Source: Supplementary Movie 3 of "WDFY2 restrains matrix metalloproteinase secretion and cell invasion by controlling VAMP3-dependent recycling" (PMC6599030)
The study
The authors ask where WDFY2, a protein with a lipid-binding FYVE domain and WD40 repeats, sits in the endocytic pathway of cultured human cells, and what it does in the sorting and recycling of endocytosed cargo.

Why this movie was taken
It is part of the description of WDFY2-labelled endosomes in living cells. Endosomes can send out membrane tubules of different classes, some associated with actin, so WDFY2 was filmed together with an actin-organizing protein. Green is GFP-WDFY2; red is mCherry-Coronin1B (labelled "Coronin"); yellow or orange is where the two signals overlap. The cells are most likely hTERT-RPE1 (human, non-cancer), although the caption does not name the line; no drug treatment is mentioned. Single panel, a small cropped region, deconvolved widefield fluorescence. One image every 2 s; the printed clock runs from 0 to 118 s. Scale bar 1 µm.

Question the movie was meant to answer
Where are WDFY2 and Coronin1B on endosomes relative to each other, and does this arrangement change or persist over time?

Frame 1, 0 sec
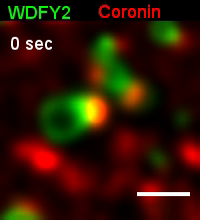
Endosomes sort what a cell has taken up: cargo bound for recycling leaves through membrane tubules, while the rest stays in the vacuole and moves toward degradation. WDFY2's FYVE domain binds PI3P, the lipid that marks early endosomal membranes. Coronin1B binds branched, Arp2/3-made actin and helps remodel it; in other work, the WASH complex builds such actin in small patches on endosomes, and in COS-7 late endosomes type I coronins confine it to the bud neck (PMC9274145). The movie asks whether WDFY2 membrane and this actin keep a fixed arrangement.

At the start, the endosomes are already polarized. The largest, a vacuole about 1 µm across, carries WDFY2 around its limiting membrane, with a dark lumen, but concentrates it on one side. Coronin1B caps that same side, its peak slightly outside the WDFY2 maximum, as expected if actin sits on the cytosolic face of a WDFY2-rich subdomain, perhaps a tubule base; no tubule is resolved here. An elongated WDFY2 compartment nearby, possibly two touching endosomes, has Coronin1B along its side. A stronger Coronin1B patch off its far end carries faint WDFY2 of its own, so it may belong to a separate small vesicle. Because the offsets point in different directions, a simple channel shift is unlikely to explain them. Coronin1B patches without WDFY2 probably mark other actin structures or endosomes lacking WDFY2. One frame cannot show whether the pairing lasts.

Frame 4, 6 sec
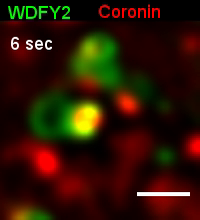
The large vacuole keeps its polarity: over 6 s the organelle shifts slightly, and the WDFY2-rich domain and its Coronin1B cap move with it, which argues against a chance crossing. The two signals now overlap more, with WDFY2 extending to both flanks of the Coronin1B peak. The domain may have turned relative to the focal plane, or WDFY2 membrane may be bulging into the actin patch; no tubule is resolved.

Other pairings are looser. The small round endosome travels toward the elongated compartment, leaving a Coronin1B patch behind, while Coronin1B appears on its leading side by 4 s. By 6 s it seems to have joined the compartment, giving a broader, lobed shape, though docking, fusion and overlap in depth look alike here. The Coronin1B patch off the compartment's far end keeps a faint WDFY2 vesicle beside it and now stands apart from the compartment, which favours its being a separate small endosome.

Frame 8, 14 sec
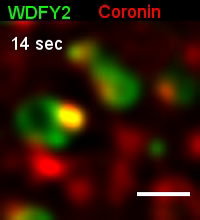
The large endosome now sends out a tubule, so its WDFY2-rich pole was a tubule-forming domain. WDFY2 emerges beyond Coronin1B at 8 s and reaches roughly half a micrometre past it at 10 s, leaving Coronin1B between the vacuole and a bright WDFY2 tip. Branched actin therefore probably lies along the tubule's neck, where it could stabilize the membrane or help push or constrict it. By 12 s the bright tip is gone and a faint WDFY2 thread runs toward the neighbouring endosome; by 14 s only a compact, overlapping domain remains. Retraction, scission with departure of the carrier, or tilting out of focus could each explain this. Coronin1B stays at the pole throughout.

The compartment above resolves into two lobes joined by a narrow neck, making complete fusion at 6 s unlikely. Its larger lobe keeps a Coronin1B patch on one side. The Coronin1B patch off its far end travels away with its faint WDFY2 vesicle, as a small independent endosome would.

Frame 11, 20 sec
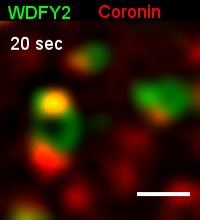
The large endosome keeps its WDFY2-Coronin1B domain while that domain changes shape and position on the vacuole. At 16 s WDFY2 extends sideways from the cap into a bright bulb, and by 18 s it forms a short band with Coronin1B along its outer face. This could be a stubby tubule lying against the vacuole, so reorientation or retraction remains plausible for the earlier tubule, without excluding scission. By 20 s the paired signals sit roughly a quarter turn around the vacuole, after most of the shift in the last 2 s. In that step the lumen moves about 0.3 µm and the Coronin1B site only about 0.15 µm, so the vacuole seems to swing around its actin site; simple rolling in place would instead leave the lumen still. The site may be anchored to surrounding actin, or may slide along the membrane. A bright, WDFY2-poor Coronin1B patch that has hardly moved since the start now abuts the opposite side because the vacuole has reached it.

The larger lobe of the two-lobed compartment sends a thin WDFY2 extension to the small Coronin1B-bearing vesicle at 16 s; it is gone at 18 s. The compartment's neck thins to a faint thread at 18 s and is gone at 20 s, as the larger lobe moves about 0.6 µm toward that vesicle in 2 s, probably motor-driven. Fission or separation of tethered endosomes could explain this. Each keeps Coronin1B on one flank, with no distinct patch centred on the neck.

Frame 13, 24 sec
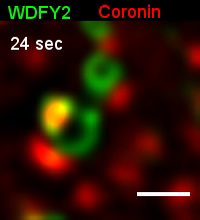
The large endosome continues to swing around its actin site. Its lumen moves about 0.35 µm further between 20 and 24 s while the WDFY2-Coronin1B domain moves about 0.2 µm, staying against the membrane; over 18-24 s the lumen covers well over half a micrometre and the domain ends within about 0.2 µm of its start. Anchored actin with membrane sliding past it would give this, as would turning in depth. The WDFY2-poor Coronin1B patch, almost opposite the domain at 20 s, is now about a quarter turn from it, yet it has barely moved itself: the vacuole is sliding past it, so it is probably a separate actin structure. WDFY2 now flanks the paired Coronin1B peak, and a separate WDFY2 spot without Coronin1B appears on the rim, perhaps a fold, a short bud or a tubule seen end-on.

The larger lobe from the former compartment probably moves back, covering about 0.8 µm between 22 and 24 s, a speed suggesting microtubule motors. It appears as a ring near the new spot, with size and WDFY2 content close to the lobe's and well above the small endosome's; contact or fusion is not shown. Coronin1B now lies on its trailing flank. The small endosome probably moves ahead of it, with Coronin1B trailing too.

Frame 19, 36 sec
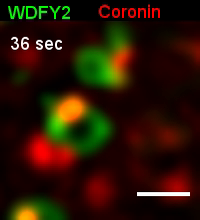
The large endosome remodels WDFY2 membrane around one persistent actin-bearing domain. A WDFY2 bridge reaches from beside the domain to the neighbouring endosome at 26 s and is lost by 30 s, when WDFY2 bulges outward beside Coronin1B instead. By 36 s a faint bud remains there, with WDFY2 enriched on the adjacent rim. The bridge could be a short tubule or merely touching membranes; no transfer or scission is shown. The WDFY2-poor Coronin1B patch still abuts the vacuole and looks two-lobed by 36 s, but it has stayed within about 0.3 µm of its starting place while the vacuole travelled farther and approached it. It is therefore more likely neighbouring actin, or an endosome without WDFY2, than a second domain of this organelle. The separate WDFY2 rim spot blends into the rim by 30 s, suggesting a transient fold or bud.

The neighbouring endosome becomes polarized: Coronin1B holds one flank from 26 s, and WDFY2 concentrates beside it by 32 s. The small endosome, which carries a Coronin1B-bearing tip of its own, comes up to this flank at 28-32 s, so that one actin patch lies between the two and the pair looks continuous. Docking at an actin-rich site fits this, and the new WDFY2 enrichment may partly belong to the contact; fusion is not shown. Another endosome, partly in view since the start, also pairs the two proteins.

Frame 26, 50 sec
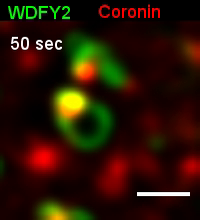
The large endosome keeps its mixed domain while WDFY2 membrane apparently extends through it. The Coronin1B cap spreads along the rim at 40 s. By 44 s the paired signals project outward, leaving a gap between two WDFY2-rich shoulders, as if a bud stands on a neck too thin or out of focus to resolve. The pair settles back at 46 s, and a WDFY2 bulb protrudes past Coronin1B at 48 s, then merges into a compact, WDFY2-richer domain by 50 s. This resembles the 8–10 s tubule and suggests repeated tubulation from one actin-bearing site; no carrier is seen leaving. The vacuole has drawn clear of the WDFY2-poor Coronin1B patch by 46–48 s, leaving it behind, as expected of a separate actin structure.

The neighbouring endosome and the small endosome docked on it become one branched WDFY2 outline at 38–42 s, and its lumen is no longer visible. Much of the branching probably comes from this pairing, though tubulation and turning in depth may add to it; whether the membranes have fused is unresolved. A bud looks detached at 46 s but continuous again at 48 s, so scission is unsupported. The main Coronin1B patch marks a branch junction, then an arm's end, while a dimmer patch lies at the tip of the other arm from 44 s, faint or lost in single frames.

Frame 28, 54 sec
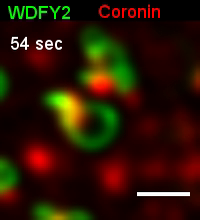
The large endosome extends its WDFY2-rich domain into a tubule again, from the same Coronin1B-bearing site. At 52 s the compact domain separates into a distal WDFY2 cap and a proximal Coronin1B patch. By 54 s WDFY2 tapers sideways to a tip roughly 0.4 µm beyond the main overlap, while Coronin1B stretches along one side of the stalk. Branched actin thus seems to lie along the base and neck, where it could support or bend the tubule, rather than capping its tip. The intense spot at 50 s may have been this tubule folded or seen end-on. Scission is not shown.

The neighbouring endosome arranges the proteins differently: one arm's Coronin1B patch moves away from the main WDFY2 membrane by 54 s, trailing a faint mixed thread, with a small WDFY2 bud beside it. Actin could be pulling out a thin tubule, though a nearby vesicle overlapping the arm is possible. Its other arm still ends at a dimmer Coronin1B patch, close to the large vacuole. Another endosome, entering at 52 s, carries Coronin1B at one pole, so polarized pairing is not unique to the large vacuole.

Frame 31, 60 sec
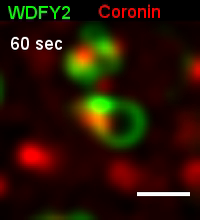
The large endosome stretches its WDFY2 tubule further and then appears to draw it back, while Coronin1B stays at the base and neck. By 56 s the WDFY2 tip reaches about 0.8 µm past the main overlap, joined by a thin mixed stalk, as the vacuole moves the opposite way; opposing pulls, perhaps from motors, could help stretch it. At 58 s WDFY2 gathers into a bright distal bulb, with Coronin1B between bulb and vacuole. By 60 s a similar bulb lies against the rim beside Coronin1B, so the tubule probably folded back or retracted. Loss of the first bulb and appearance of another within the 2 s gap remains possible, so scission is unproven.

The neighbouring endosome's mixed thread is gone by 58 s, and its Coronin1B patch sits on a rounded WDFY2 lobe by 60 s, weakening sustained actin pulling as an explanation. Its body touches the vacuole at 58 s, but the contact is largely lost at 60 s, giving no evidence of fusion.

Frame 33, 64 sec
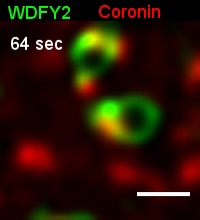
The neighbouring endosome now carries up to three Coronin1B sites around one WDFY2 membrane, so one endosome can probably hold several actin-bearing domains. By 62 s its lumen is visible again, with Coronin1B between two WDFY2-rich shoulders, and by 64 s it is a clear ring. Its earlier loss of lumen therefore probably owed much to turning or focus, though overlapping compartments remain possible.

This endosome also extends a short WDFY2 bud toward the large vacuole at 62 s. The Coronin1B patch beside the bud's tip is probably the one that lay at the end of its arm through the 50s: it shifts by about 0.4 µm between 58 and 60 s, lies between the two endosomes at 60 s, and by 64 s is brighter and overlaps the tip. The endosome thus seems to carry this actin site along; brightening may be new assembly or arrival in focus. Here Coronin1B lies near the tip, unlike the large endosome's tubule.

The large endosome keeps its WDFY2 bulb beside Coronin1B as the whole organelle shifts by 0.2–0.3 µm. This shared movement favours a retracted or folded tubule that is still attached.

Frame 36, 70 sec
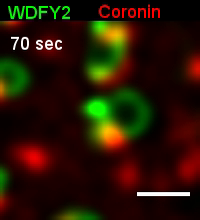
The large endosome separates its WDFY2-rich bulb from its actin site while both stay against the vacuole. The bulb rounds up and brightens by 66–68 s. Its distance from the Coronin1B peak grows steadily, from about 0.25 µm at 64 s to about 0.4, 0.5 and nearly 0.6 µm at 66, 68 and 70 s. WDFY2 also flanks the Coronin1B patch, so the mixed domain persists. The bulb may be a bud or folded tubule sliding along the membrane, or two membrane extensions resolving as the endosome turns; scission is not shown.

The neighbouring endosome draws its short bud back into a broad rim by 66 s, so Coronin1B's position near that tip was brief. Coronin1B then spreads along its outer flank, and by 70 s a thin strip curves outside the WDFY2 rim. Merging patches, new assembly or rotation could each produce this, but the outer position fits actin on the cytosolic face.

Another ring-shaped endosome enters with Coronin1B at one pole, again supporting polarized pairing as common here.

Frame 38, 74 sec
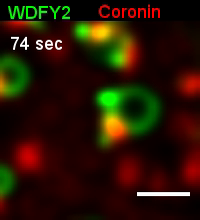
The large endosome keeps its WDFY2 bulb attached while it moves. Vacuole, bulb and Coronin1B site shift together by about 0.2 µm, and the bulb stays roughly 0.55 µm from the Coronin1B peak, so the separation seen at 70 s has stopped growing. By 74 s WDFY2 joins the bulb to both the rim and the actin site, favouring a bud or folded tubule over a released carrier, although blur could bridge close membranes. A faint WDFY2 tail also appears beyond Coronin1B, opposite the bulb. The actin patch therefore sits between two WDFY2 extensions, perhaps a shared base or the middle of one tubule lying along the vacuole.

The neighbouring endosome briefly touches the vacuole with a narrow mixed tip at 72 s, then separates by 74 s; no fusion or transfer is shown. It now holds two well-separated Coronin1B domains: one between a WDFY2 bud and the body, the other outside a newly concentrated WDFY2 spot. This strengthens the case for several actin domains on one endosome.

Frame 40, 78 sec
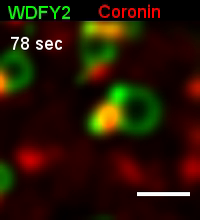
The large endosome keeps its mixed domain while redistributing WDFY2 around it. The bulb and Coronin1B site swing the same way around the vacuole by roughly 30° between 74 and 76 s, staying about 0.5 µm apart, which supports attached membrane on a turning organelle. In the next 2 s the Coronin1B site hardly moves while the bulb turns partly back, closing to about 0.4 µm, so the two are not rigidly coupled. The bulb dims slightly as WDFY2 rises at the actin site and the faint tail beyond it becomes a distinct lobe, leaving Coronin1B between two WDFY2 ends. Membrane may be shifting along one tubule past its actin-bearing middle, or a second tubule may be growing from a shared base; tilting could produce the same exchange in brightness. No scission is visible.

The neighbouring endosome retains both Coronin1B domains as its lumen clears, but they move from about a quarter turn apart to nearly opposite poles, so in-plane rolling alone is insufficient. A faint WDFY2 thread appears beside the pole facing the vacuole by 78 s, possibly a new tubule.

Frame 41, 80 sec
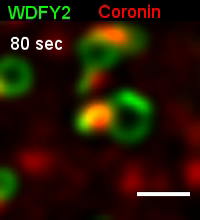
The large endosome separates its WDFY2 bulb from its actin site. The compact bulb becomes an elongated WDFY2 band along the rim, shifted roughly 60° around the vacuole, while the Coronin1B site turns only about 20° the same way. Their centres move from about 0.4 to 0.7 µm apart, so rigid in-plane rolling cannot explain this. The bulb may have flattened toward the limiting membrane, or a tubule may now lie along it; turning in depth remains possible. The band has little Coronin1B, so local WDFY2 enrichment need not coincide with this actin. Coronin1B keeps its other WDFY2 lobe, which still points away from the vacuole and is probably joined by faint membrane.

The neighbouring endosome's thread becomes a clearer WDFY2 tubule, about 0.4 µm long, with Coronin1B beside its stalk rather than at its tip. This supports new tubulation and resembles the large endosome's arrangement at 54 s.

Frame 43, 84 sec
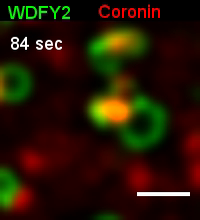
The large endosome keeps two WDFY2-rich places with different actin content. The band without Coronin1B shrinks to a rim spot by 82 s and is dimmer at 84 s, but the spot stays at the same part of the rim and remains about one and a half times brighter than ordinary rim. The membrane patch has therefore shortened or tilted rather than vanished; partial flattening, with WDFY2 spreading, or loss of part of it as a carrier could look alike. Coronin1B and the outer WDFY2 lobe move with the vacuole, about 0.3 µm overall, so this mixed domain holds together through the change.

The neighbouring endosome's tubule, still flanked by Coronin1B at 82 s, is no longer distinct at 84 s. A faint mixed patch, probably the same Coronin1B with its remaining WDFY2, lies between its body and the vacuole's mixed domain, as if the tubule is retracting or swinging; apparent contact does not show fusion. At its other pole, Coronin1B dims as WDFY2 concentrates alongside.

Another endosome, farther away, shows a clear Coronin1B patch beside WDFY2-enriched membrane by 84 s, another case of adjacent, incompletely overlapping domains.

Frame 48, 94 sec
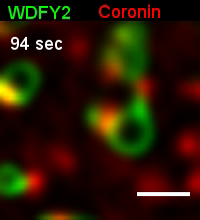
The large endosome keeps its mixed domain and rebuilds its second WDFY2-rich place into a projection. The outer WDFY2 lobe stands clear at 86 s with Coronin1B between it and the vacuole. At 90 s WDFY2 runs unbroken from lobe to rim, making the organelle teardrop-shaped and supporting the lobe as attached membrane. The lobe pulls in by 92 s, and its WDFY2 at 94 s is about half as bright as at 86 s.

The rim spot with little Coronin1B brightens again by 86 s and is still present at 94 s, when it tapers toward a WDFY2-poor Coronin1B patch between the endosomes. That patch probably belongs to the neighbouring endosome: it follows on, with a jump of about 0.4 µm in 2 s, from the Coronin1B that flanked the neighbour's tubule at 80–82 s. The vacuole may be forming a bud toward its neighbour's actin; whether that actin pulls or supports it, and whether the membranes touch, is not resolved. Fusion is not shown.

The neighbouring endosome turns and lengthens, with a second Coronin1B patch along one flank. Another endosome's WDFY2-rich pole and outer Coronin1B patch swing around together, again indicating coupling.

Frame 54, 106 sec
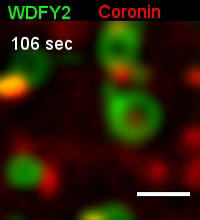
The large endosome turns with its mixed domain, probably carrying it around in depth. At 96-98 s the WDFY2 lobe again stands out on a Coronin1B-bearing stalk, though it is still dim, and both signals weaken further as the domain moves onto the rim by 102 s. A faint Coronin1B spot appears across the lumen by 104-106 s. Actin on the membrane above or below the vacuole would look like this; entry into the lumen is unlikely, though patch disassembly could add to the dimming.

The vacuole's WDFY2-rich corner, which has little Coronin1B, stays brighter than the rest of the rim throughout and moves about 60° around it in the direction the mixed domain was turning, which supports turning of the whole organelle. It starts tapered against the neighbouring endosome's actin. The neighbour's two Coronin1B patches form one band at 100 s, then a single patch, through merging or turning. The close apposition could be a tether; fusion is not shown.

Another endosome places Coronin1B between two WDFY2 spots at 98 s. From its Coronin1B-poor side a faint WDFY2 extension appears by 100 s, perhaps a tubule without this actin. By 104 s it looks like a separate piece about half a micrometre long, and by 106 s it has moved about 0.3 µm farther off, with only a faint trace behind it. A released carrier is possible, but the weak signal leaves scission unproven.

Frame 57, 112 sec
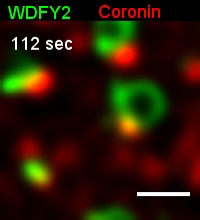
The large endosome brings its mixed domain back to the rim: Coronin1B reappears beside WDFY2 by 108 s as the lumen darkens, then brightens through 112 s. It returns farther around the vacuole in the same sense as before. This supports carriage of the domain above or below the vacuole, so neither disassembly nor entry into the lumen is needed. The WDFY2-rich corner with little Coronin1B also persists, about a quarter turn away. A faint WDFY2 extension lies beside the mixed domain at 112 s.

The neighbouring endosome forms a WDFY2 bud beside Coronin1B at 108 s, barely touching the vacuole, but the bud is broad again by 110 s. By 112 s it has moved away with its Coronin1B, as expected if that actin is its own. The vacuole's corner survives the separation, so sustained pulling there is unlikely.

The faint WDFY2 piece that had left another endosome's side appears to reach the neighbouring endosome at 108 s and is gone by 110 s. A small carrier travelling about 0.15 µm/s would fit, as would a new tubule from the neighbour; transfer is unproven.

That other endosome stretches its overlapping signals into a band, with WDFY2 and Coronin1B peaks about 0.5 µm apart by 112 s. A dim body remains beside the band, so it may be an in-focus stretch of rim or a tubule with actin at one end. A smaller endosome shrinks abruptly to a compact mixed spot, through reshaping or focus; fission is unproven.

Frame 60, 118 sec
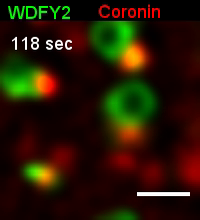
The endosomes keep WDFY2 and Coronin1B paired to the end while the membrane beside the actin keeps remodelling. The large endosome enriches WDFY2 at its mixed domain at 114 s, then by 118 s carries a dimmer, broader domain, perhaps a stubby bud flattening or a domain tilting out of focus. Its separate WDFY2-rich corner loses its point and becomes a broad flank, but WDFY2 there still stands well above the rest of the rim at 118 s, with almost no Coronin1B. An actin-poor enrichment can thus outlast its contact with the neighbour's actin.

The neighbouring endosome projects a WDFY2 bud beside Coronin1B at 116 s; by 118 s the signals overlap outside a clear ring, probably because the bud swings into line with the actin or shortens. No carrier leaves.

The endosome that had formed a band shows a rounded WDFY2 body with Coronin1B at one pole by 116 s, their peaks still 0.4–0.5 µm apart, so the band was probably largely its rim.

Over 118 s, then, Coronin1B marks persistent sites next to WDFY2 membrane, overlapping it variably. Whether actin drives tubulation remains untested here.

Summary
Early endosomes sort cargo through membrane subdomains. WDFY2, which binds PI3P, outlines their limiting membrane here and concentrates in places. Coronin1B, which reports branched actin, sits beside or over many of these enrichments. The large endosome starts with one mixed pole (0 s) and keeps it throughout; at 18–24 s the vacuole swings around this actin site, which itself hardly moves. From the site WDFY2 membrane extends at 8–10 s and 52–58 s, with Coronin1B mainly at the base or neck, then compacts, probably by retracting or folding. A bulb beside the site draws away from the actin by 70–80 s and becomes a rim spot that dims at 82–84 s, after which a WDFY2-rich corner with little Coronin1B persists to 118 s. The whole organelle turns at about 96–112 s, carrying the mixed domain over the lumen (104–106 s) and back to the rim. The neighbouring endosome is joined by a small endosome at its Coronin1B flank (28–42 s), forms buds and a short tubule (78–80 s), and probably carries one Coronin1B site along from the 50s to the end. A bright WDFY2-poor patch against the vacuole stays still and is left behind by 46–48 s. No scission or fusion is established; a faint piece moving between two endosomes at 104–108 s is the best candidate carrier.

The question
WDFY2 covers the endosome's limiting membrane, whereas Coronin1B occupies discrete sites that partly overlap WDFY2-rich membrane or lie just outside it. The frames at 0, 36, 84 and 118 s show this, and 54 and 58 s show Coronin1B along the base and neck of a WDFY2 projection. This fits other work placing actin and coronin at late-endosome bud necks (PMC9274145) and coronin1B with recycling tubules on RPE-1 macropinosomes (PMC8325962). The pairing persists for nearly two minutes on the large endosome and recurs on others, but its geometry changes within seconds. Some Coronin1B lacks WDFY2, and some WDFY2 enrichments have little Coronin1B (80, 118 s). The movie answers position and persistence clearly at the domain level, but only partly for tubules, because thin necks, depth, 2 s gaps and clipped display of the brightest signals limit it. It does not test causality. In the study's latrunculin B movie, long thin WDFY2 tubules still appear after the drug, so intact actin may not be required to form them; that is one field without Coronin1B.

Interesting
First, one actin-bearing site on the large endosome extends WDFY2 membrane repeatedly (8–10, 48, 52–58 s). It could be a stable tubulation platform whose attempts often fail to release carriers, with actin holding the neck rather than pushing out the tubule. I am moderately confident of repeated extension, less so of retraction. Fast volumetric imaging with a recycling cargo would test release; acute Arp2/3 inhibition with tubule length and scission scored would test what actin does.

Second, WDFY2-rich membrane does not need Coronin1B beside it to last: the bulb that leaves the actin dims (82–84 s), but an actin-poor corner in about the same place stays enriched to 118 s. WDFY2 enrichment might follow curvature or PI3P, with actin added at some sites only. Confidence is moderate for persistence and low for cause. Imaging a PI3P probe with WDFY2 and Coronin1B, with and without WASH depletion, would test this.

Third, the neighbouring endosome appears to hold several Coronin1B sites (64, 74 s), which later appear as one (100–106 s), after a small endosome docked on its actin flank. Separate sorting domains might coexist, arrive with incoming endosomes and merge. Confidence is moderate for coexistence and low for merging. Three-dimensional imaging with WASH and retromer markers would distinguish merging from rotation.

